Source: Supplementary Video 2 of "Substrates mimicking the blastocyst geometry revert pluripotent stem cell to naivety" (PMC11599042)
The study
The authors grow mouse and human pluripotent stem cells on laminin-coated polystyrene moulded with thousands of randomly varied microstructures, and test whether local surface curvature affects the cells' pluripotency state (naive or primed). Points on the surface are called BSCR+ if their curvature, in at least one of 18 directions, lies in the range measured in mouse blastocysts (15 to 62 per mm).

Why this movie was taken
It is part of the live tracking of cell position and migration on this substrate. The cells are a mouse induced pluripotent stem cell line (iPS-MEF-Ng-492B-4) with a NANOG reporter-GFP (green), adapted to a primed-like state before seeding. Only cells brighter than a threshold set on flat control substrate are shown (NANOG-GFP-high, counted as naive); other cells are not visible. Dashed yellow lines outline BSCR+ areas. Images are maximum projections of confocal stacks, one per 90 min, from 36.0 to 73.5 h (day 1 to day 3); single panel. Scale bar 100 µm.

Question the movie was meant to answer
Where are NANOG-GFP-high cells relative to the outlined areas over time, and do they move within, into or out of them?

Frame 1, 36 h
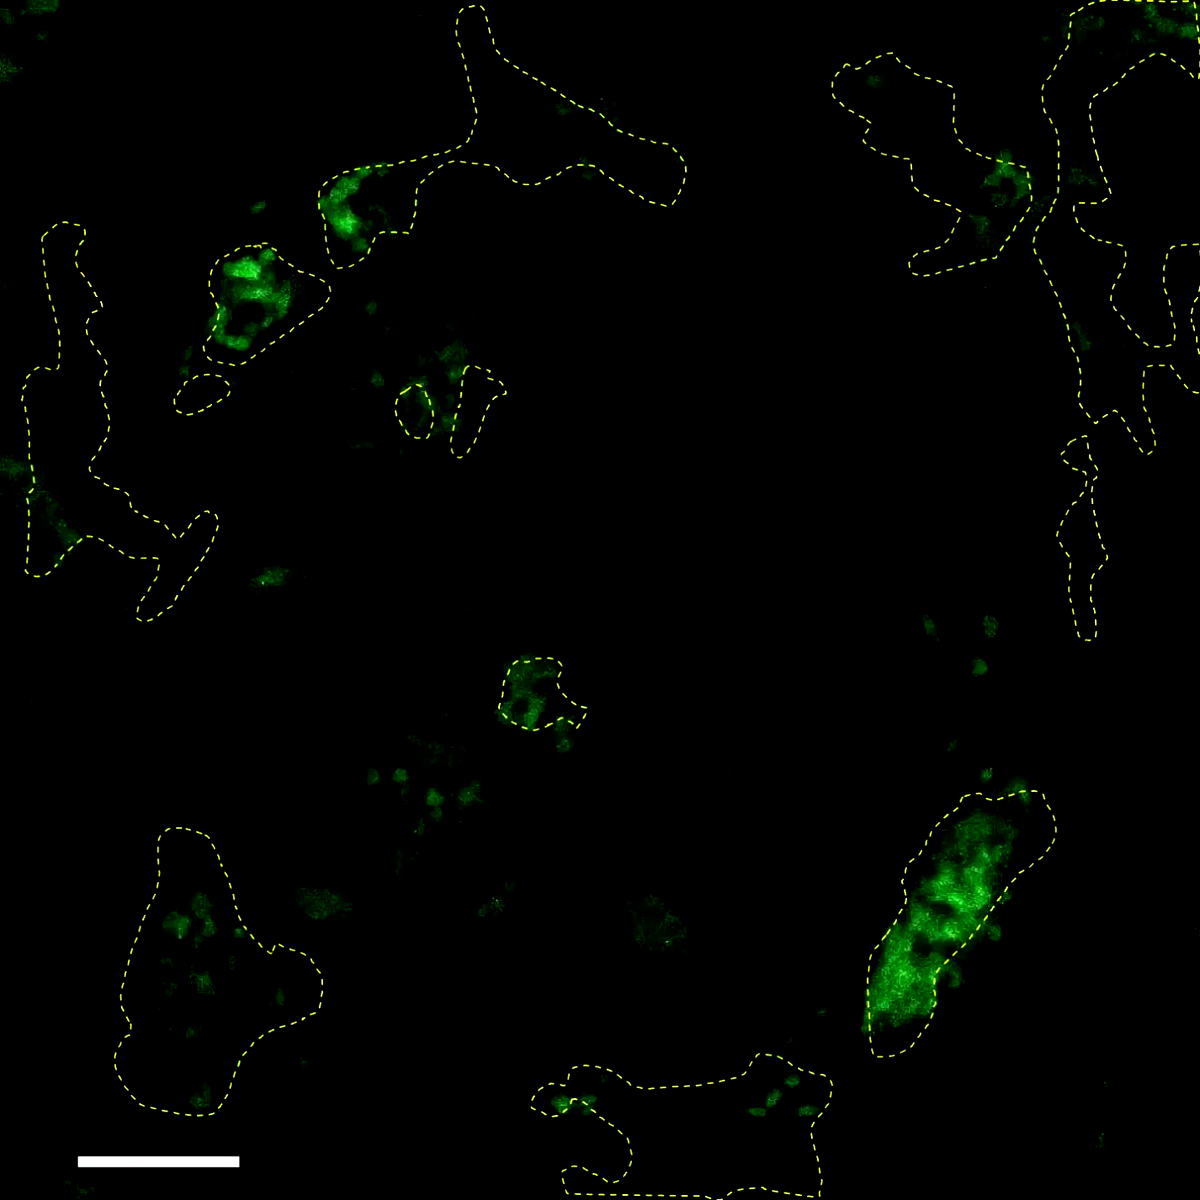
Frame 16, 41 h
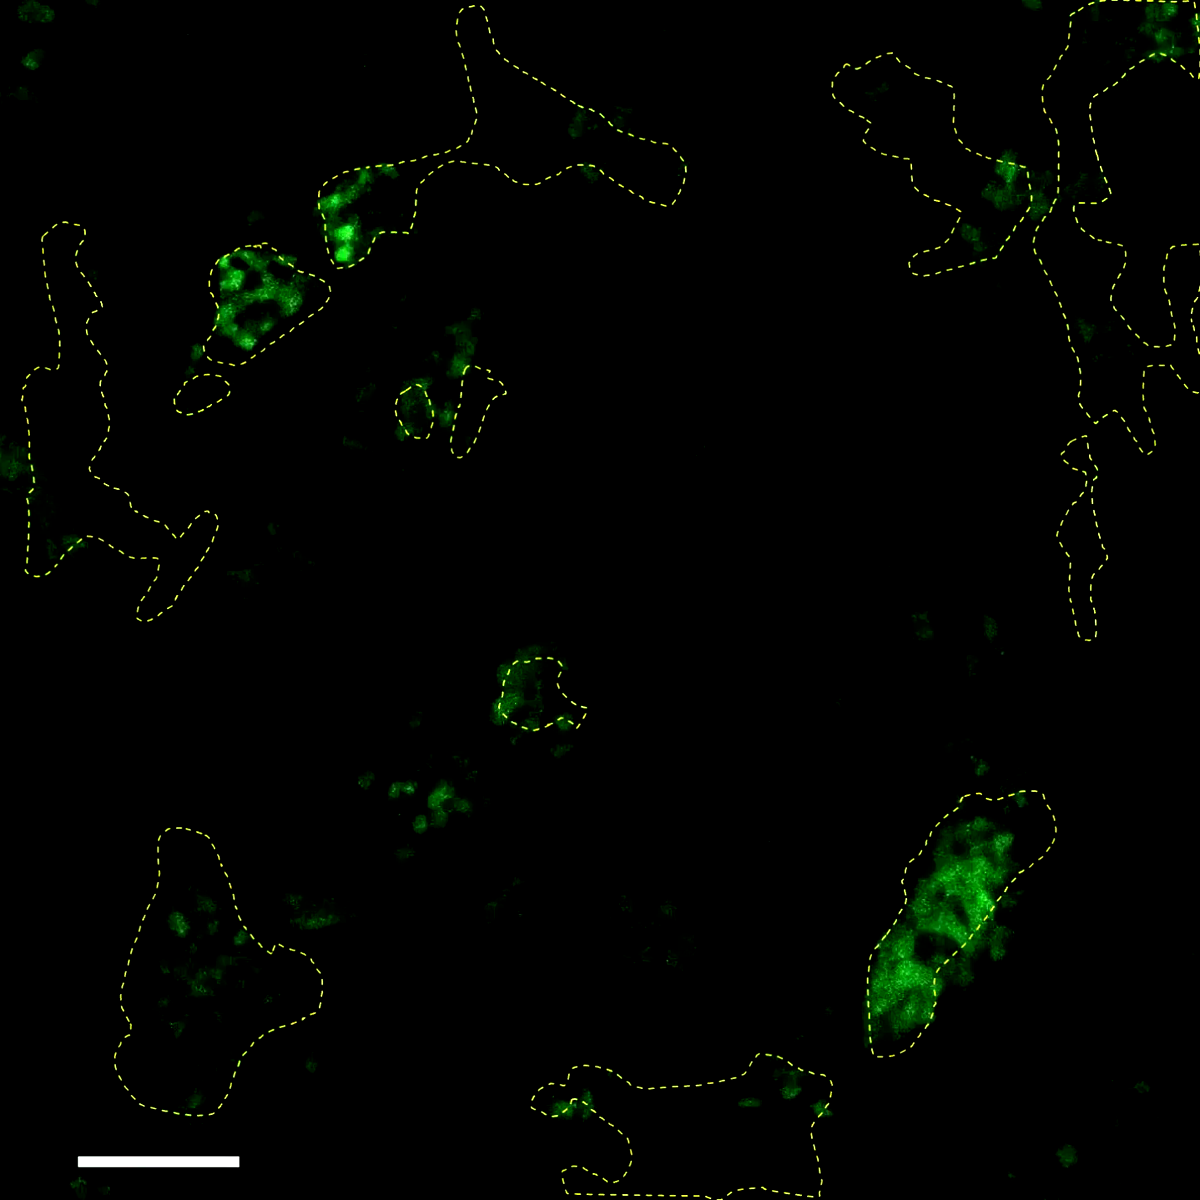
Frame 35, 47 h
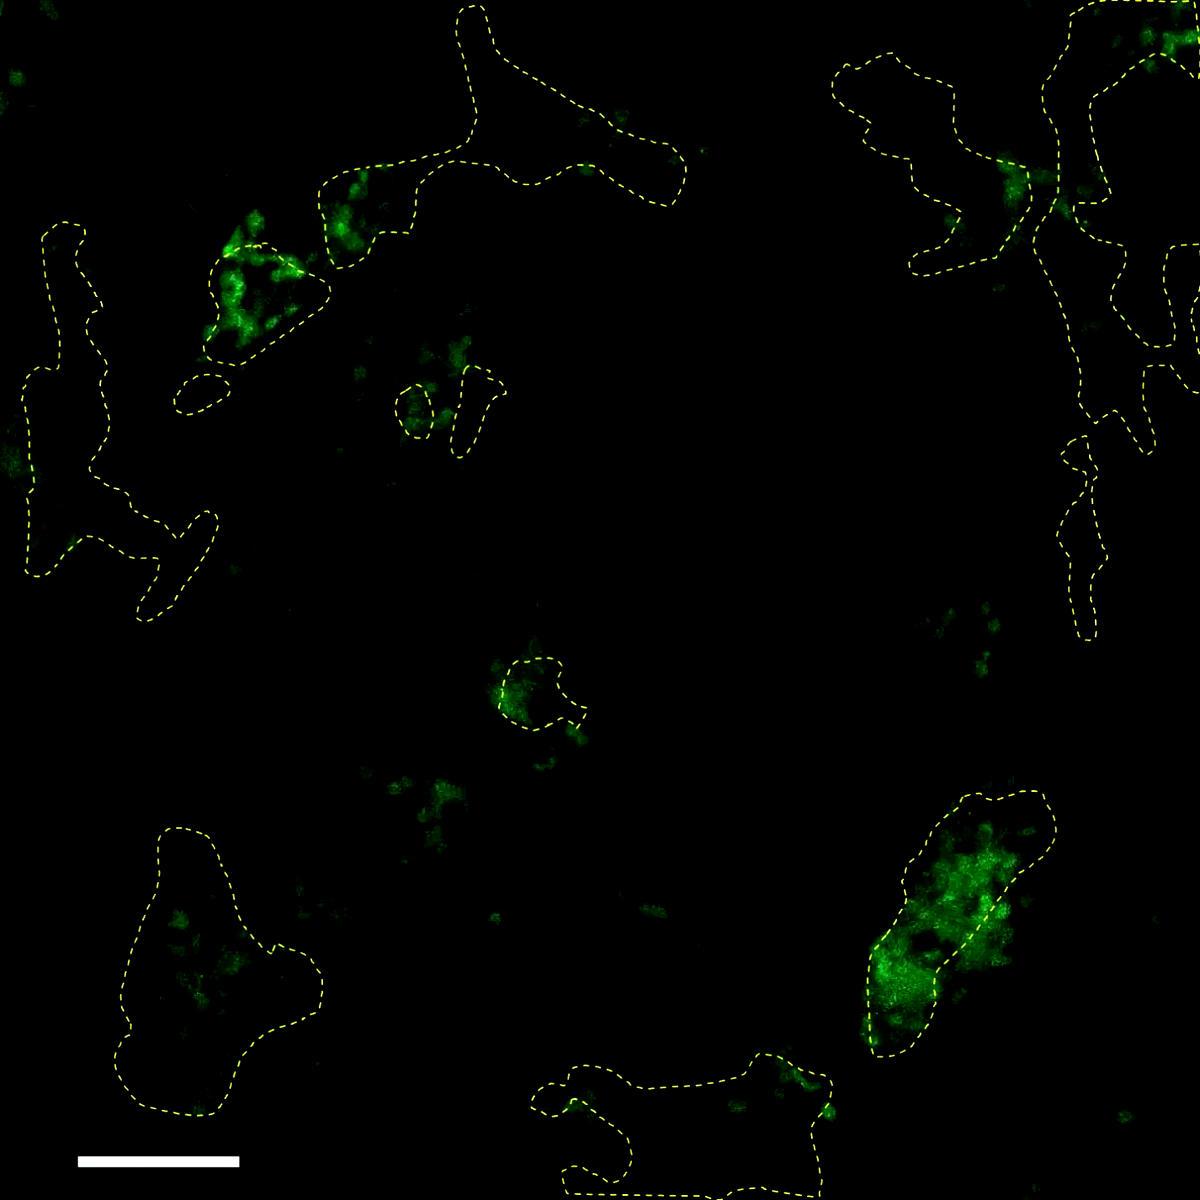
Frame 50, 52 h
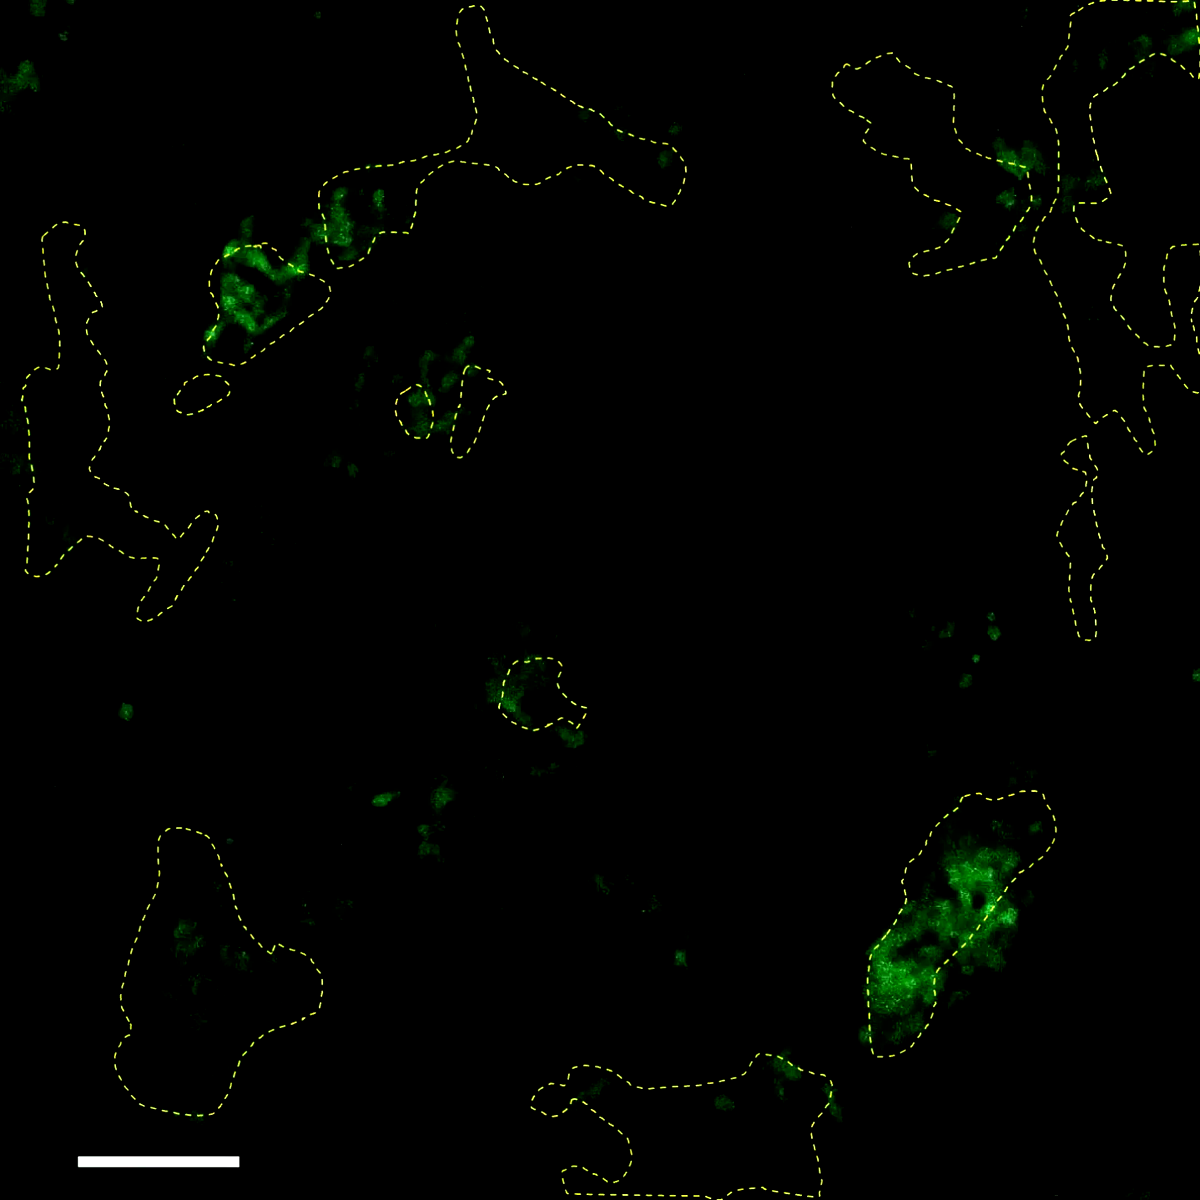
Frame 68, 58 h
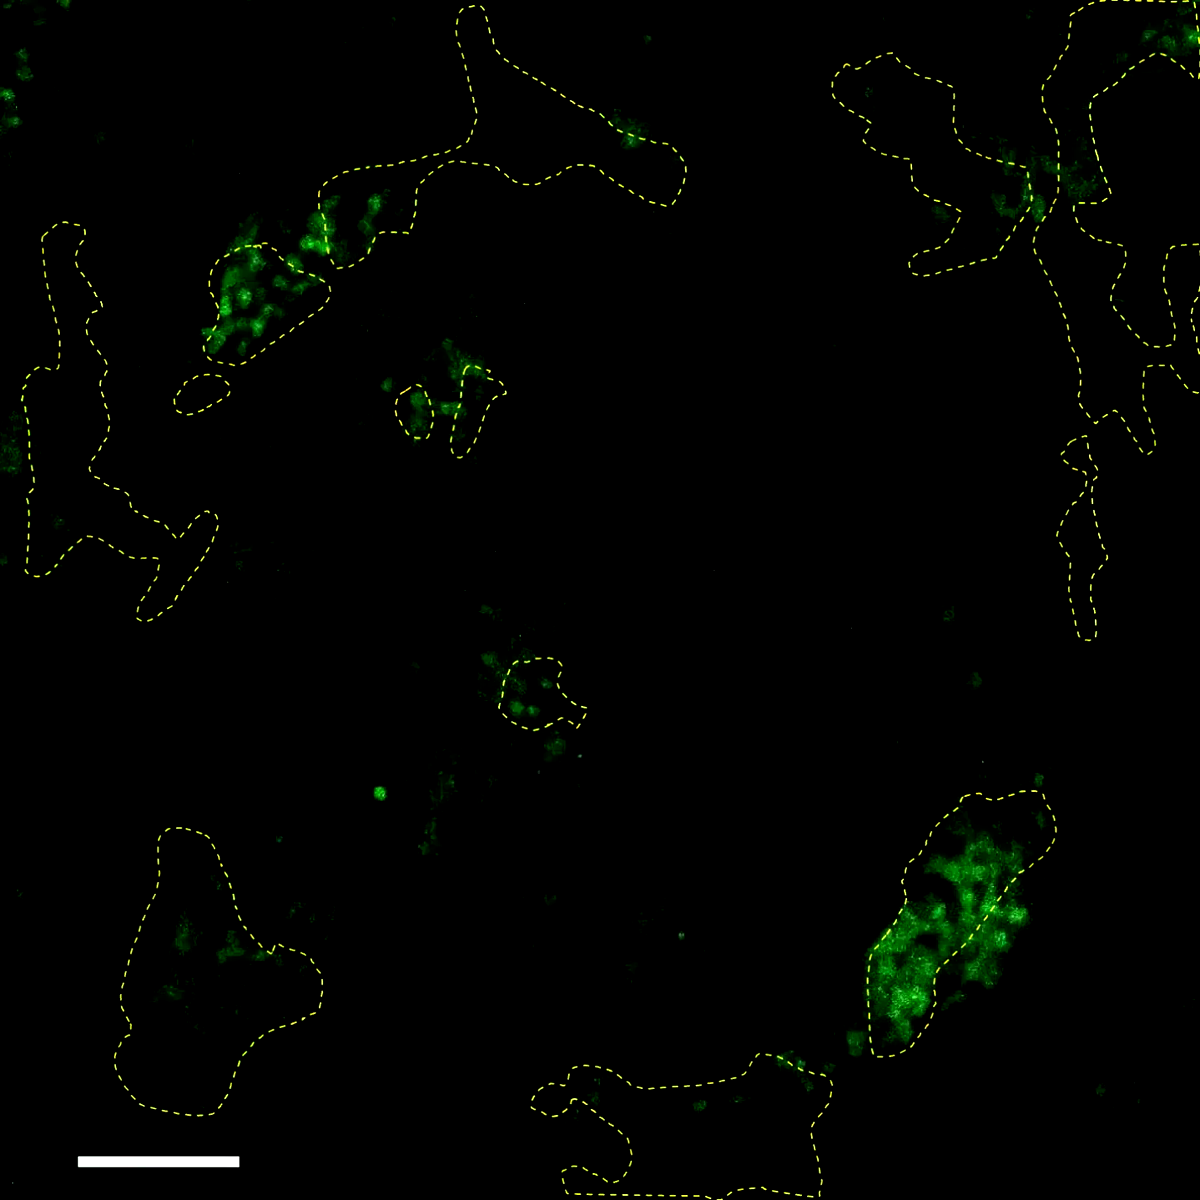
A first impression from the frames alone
A NANOG-dark gap recurs at nearly the same place on the substrate for about 38 h. Seen: many gaps open and close, but in almost every sampled frame from 36 to 74 h a dark gap lies at nearly the same spot beside the waist. It changes size and outline, and it is hardest to follow around 65-69 h. The notes stress transient gaps and do not trace this one across the whole movie. Inference: mobile cells near threshold should make gaps at random places. A gap tied to the substrate suggests a local feature that excludes cells, a steep wall or peak, or a curvature that holds resident cells NANOG-low. A stable lumen or a persistent NANOG-low clone is also possible. If living NANOG-low cells fill it, it would map a local curvature that opposes the naive-like state inside a favourable area.

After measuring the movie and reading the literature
A small dark patch persists inside one colony
In one stem-cell colony on a moulded surface, one patch about one to several cells wide stays below the NANOG-GFP display threshold in all 25 images over about 36 hours while creeping about 14 micrometres, but the movie cannot show what is in it or whether the surface keeps it dark.

What decides this finding is missing: there is no nuclear or brightfield image of this colony at these times, no curvature value at this site, and no replicate of the same moulded feature. The gap can be confirmed; its cause cannot.

The first reader saw a dark gap at nearly the same place for most of the movie. The gap is there. Linking dark areas by overlap gives one gap in 25 of 25 distinct images at three thresholds; the next lasts 13-15. It spans about 54-512 µm², one to several cells. In the time-averaged map it is the clear maximum, dark 61% of the time against at most 23% elsewhere in the colony core.

"The same place" is only roughly right. The gap's centre creeps about 14 µm. The marked point is partly lit until about 43 h, nearly black from 45 to 64.5 h and lit from 67.5 h, although the gap's edge then lies 2-3 µm away. Stage drift is about 3 µm and of the opposite sign.

The reader argued that mobile cells should make gaps at random. But the dark pattern elsewhere in this colony remembers itself for hours (0.52 at 1.5 h, 0.14 at 12 h). Simulated fields matched to that part never gave so long a gap (0 of 324); fields with longer memory did in 3-7%. These fields were less persistent than the data, and the site was chosen afterwards. The gap is unusual here, but it does not prove a fixed cause. Of two colonies measured, one has such a gap; in the other the longest lasts 12 of 25 images, though its two longest lie near each other. Video 1 cannot test it.

Black in this movie means below threshold, not empty: Supplementary Fig. 7 shows dim areas of colonies turning black on thresholding. Reporter-low cells are common in these areas. Only about 30% of 1i cells are GFP-high in BSCR+ at 48 h (ED Fig. 4), and reporter-dark areas over nearly continuous nuclei appear in ED Fig. 3 and, with inhibitors, Fig. 4j. NANOG-low cells in mouse stem-cell cultures are well known. I therefore favour a slowly changing cluster of NANOG-low cells in a crowded channel, about 60%; this is inferred.

A surface cause remains possible. The surfaces are described as rounded, and curvature was measured with a 30 µm arm on a 15 µm grid, coarser than the gap. A hole or dying cells is also possible; apoptosis is raised in these areas on day 3. The paper, as far as I read it, does not report the gap.

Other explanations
1. Substrate feature that keeps cells out or holds them NANOG-low: about 20%. For: one site dominates the time-averaged map (0.61 vs 0.23), and the upper-left colony's two longest gaps also lie near each other. Against: the gap moves about its own width and its first point is lit from 67.5 h; the supplement describes rounded surfaces without sharp edges or vertical areas. Untestable here: curvature used a 15 µm grid and 30 µm arm, too coarse for a patch about 8-25 µm wide.
2. Cell-free hole, lumen or dead-cell pocket: about 15%. For: size; apoptosis is raised in BSCR+ on day 3 (ED Fig. 2b). Against: mostly continuous nuclei in other colonies, though these are not this colony and small holes occur in the nuclear layer. A lumen roofed by bright cells would be hidden in a projection.
3. Drift, focus or display artefact: about 5%. Drift is 3 µm and of the opposite sign; nearby cells stay bright. Local shading is not wholly excluded.

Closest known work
Nearest opened: PMC11599042 (source; passages and figures). Same: NANOG-GFP-low cells within BSCR+ areas, population gradient with BSCR count. Differs: no gap is followed in time or mapped to local curvature.
PMC5543144 (passages opened): NANOG-low cells coexist with NANOG-high cells in mouse ES cultures, even in 2i/LIF; single cells switch within about one cell cycle with one reporter, and more slowly with a more stable one. Differs: no spatial pattern, no topography.
PMC3565777 (passages opened): Nanog-GFP-low and -high states by cytometry over days. Differs: no position.
PMC12137650 (not opened, abstract): cells move to concave and avoid convex surfaces; T cells.
PMC4084502 (not opened, abstract): uneven epithelial cell density over pillars and pits.
Left as new: only the roughly fixed position of one reporter-dark patch for about 36 h in one colony.

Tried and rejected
My first draft said, by eye, that the upper-left colony's dark centre fills in by 63-67 h. Measurement contradicts this: one gap track ends at 52.5 h and another runs from 58.5 to 72 h. A first surrogate test with a permissive linker and a core including the colony edge gave 25-image tracks in 97-98% of null runs and also in real data with the site masked; uninformative, replaced by a check. A check's fields reach lag-1 autocorrelation 0.37-0.54 against 0.52-0.63 in the data. For place-fixedness (disk darkness 0.61) the three null sets gave 0, 0.6% and 13%. Checks failed and were redone as 28 and 27. Optical flow follows changing reporter texture and is weak evidence of motion.

